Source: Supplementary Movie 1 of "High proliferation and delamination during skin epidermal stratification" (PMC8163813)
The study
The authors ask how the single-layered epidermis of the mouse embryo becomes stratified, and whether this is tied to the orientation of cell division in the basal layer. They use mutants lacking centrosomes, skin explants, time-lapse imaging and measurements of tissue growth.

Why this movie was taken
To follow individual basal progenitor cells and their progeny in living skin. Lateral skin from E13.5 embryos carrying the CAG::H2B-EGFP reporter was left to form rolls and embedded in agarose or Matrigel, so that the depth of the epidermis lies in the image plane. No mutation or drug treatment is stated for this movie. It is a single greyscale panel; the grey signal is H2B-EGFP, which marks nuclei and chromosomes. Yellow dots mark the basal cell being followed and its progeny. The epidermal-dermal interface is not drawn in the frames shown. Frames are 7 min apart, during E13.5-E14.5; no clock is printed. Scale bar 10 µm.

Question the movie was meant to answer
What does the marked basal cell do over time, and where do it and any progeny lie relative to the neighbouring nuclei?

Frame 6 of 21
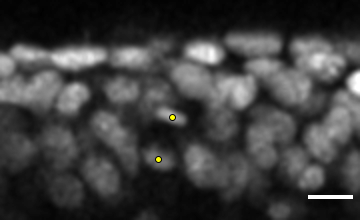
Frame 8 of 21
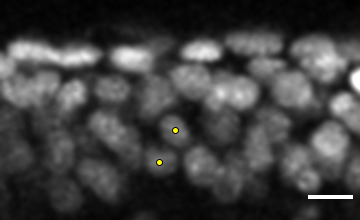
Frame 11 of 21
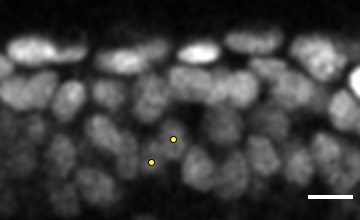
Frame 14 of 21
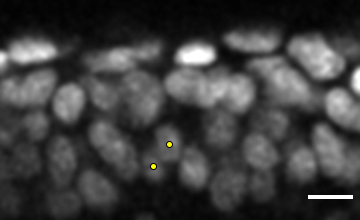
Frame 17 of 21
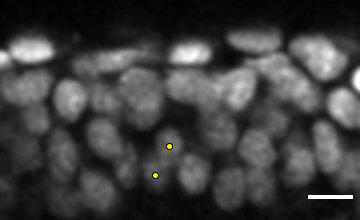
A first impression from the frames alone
The return may be two processes: the sisters close together within about 30 min, then the pair keeps sinking. Seen: the depth gap falls from about 9 to 5 µm by frame 10 and then only fluctuates, with the nuclei about 6-7 µm apart, roughly one nuclear diameter. The pair's midpoint nevertheless keeps moving inward, about 6 µm in all from frame 6 to 20, including about 3.5-4 µm after closing ended. The deep neighbour sinks only about half of that later distance. Inference: closing may stop when the two nuclei meet, while a slower descent of both daughters, by pulling, pushing from above or local repacking, continues. This goes beyond the notes, which treat the path mainly as one decelerating return.

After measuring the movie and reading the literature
Sister nuclei close up, then sink together
In the one dividing skin cell that could be measured, the outer daughter nucleus moved back towards its sister within about 35 minutes, and then both sank slowly while the lower edge of the tissue beneath them sank too.

Only one returning pair is available, in one optical plane, with no membrane label and no force test. What follows describes that pair (1 of 1); cause and generality are untested.

A basal cell in embryonic mouse skin divided with its axis towards the surface and the outer daughter came back. I refitted both nuclei and six neighbours separately from the authors' dots. The proposed two-part motion is there. The vertical gap falls from 9.8 to 3.9 µm over 35 min, then stays mostly at 4-5.5 µm, opening slightly in the last frame. The midpoint keeps sinking at 3.5±0.3 µm/h. Looking at each sister is clearer: first only the outer nucleus moves, at about 9 µm/h; afterwards both sink at 3-4 µm/h. Early midpoint motion is thus mostly half the outer nucleus's return.

What is the late sinking? The first reader's comparison neighbour is the slowest of four deep nuclei, which sink at 1.3-2.1 µm/h. The pair's excess over their mean is 1.7±0.4 µm/h to frame 20 but 0.6±0.3 to frame 18, so its size is uncertain. Directly beneath the pair the lower tissue edge sinks 4.1-4.3 µm/h, for four thresholds. The authors' interface line in Fig. 5a also flattens, while the inner sister stays 3-4 µm above it. The best reading, at about 55%, is shared descent with a flattening local border.

Several measurements limit this. The edge is set largely by the inner sister itself, so the pair may be carried, or may push or fill the bump. The edge outruns the midpoint by 0.65-0.89 µm/h. The outer nucleus's height trend differs in sign between contour and drawn line. In Movie 2 the edge fell about 3 µm just after division while the pair's midpoint moved about 1 µm. Slow rotation of the roll is not excluded.

Movie 2, one pair that stays apart, shows no closing and no late sinking, and its edge is also still late. Movie 3 cannot test it.

The paper reports incorporation without kinetics in the passages read; Supplementary Fig. 5 shows fixed explants only. The nearest paper opened, PMC5702049, already reports adjacent gut sisters about 6 µm apart and suggests passive basal movement. What remains is the separation of return from layer descent in one epidermal pair: a modest caution about reading reintegration from depth. Many pairs in 3D with a basement-membrane label would decide it.

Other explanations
(a) Active late descent of the pair, by a basal pull or pressure from above (about 20%). For: it outruns the adjacent right nucleus by 2.17±0.32 µm/h. Against: excess over four neighbours falls to 0.60±0.27 over frames 11-18; edge sinks at least as fast. The two readings can both hold, since a pair that pushes would also flatten the border.

(b) Rotation of the roll or a drifting optical section across a curved border (about 15%). For: one plane; lower nucleus dims 0.35 to 0.23 by frame 10. Against: depth-dependent movement. Needs the 3D stack, not available.

(c) One decelerating return (about 8%). For: upper nucleus alone fits one exponential of about 40 min, rms 0.46 µm. Against: sister is still, then moves; gap plateaus while midpoint continues.

(d) Dot-placement artefact (about 2%): refits agree.

(e) Closing is an unavoidable relaxation after anaphase: Movie 2 does not close, 1 pair against 1.

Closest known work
Nearest: PMC5702049 (passages opened; H2B-GFP intestinal organoids). Same: adjacent sisters end 6.0±1.2 µm apart, about one nuclear width, and basal movement of daughters is suggested to be passive. Differs: single-layered gut, no sinking border in passages read.

PMC6959978 (passages opened; mouse epidermis): oblique daughters with a basal endfoot reorient to planar within an hour, actomyosin speculated to pull; perpendicular ones almost never keep contact. It measures angle; gap and pair descent not separated in passages read.

PMC6592681 (passages opened; E14.5 explants): position scored at 1.5 h or more; no return kinetics found.

PMC8163813 (source, passages opened): same cell and outcome, no kinetics.

PMC11075550 (abstract only): reintegration in fly follicular epithelium.

Left as new: in one epidermal pair, separating return to the sister from shared descent with the border.

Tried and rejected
A heavier joint fit gave no output, replaced by a check. Lower-edge readings at fixed left columns were unstable, and the 0.13 threshold at the lower sister jumped at frame 20; thresholds 0.09-0.12 were stable. No border columns independent of marked nuclei were found beside the pair. Pre-division edge under the mother varied 35.6-37.8 µm without a clean trend, so flattening before division is not claimed. Whole-field drift rejected. The four-neighbour excess proved window-dependent and is not used as evidence for active descent. Movie 2 nuclei were not refitted; only its dots and edge were measured. Searches found no paper with this two-part motion, limited to open-access titles and abstracts.

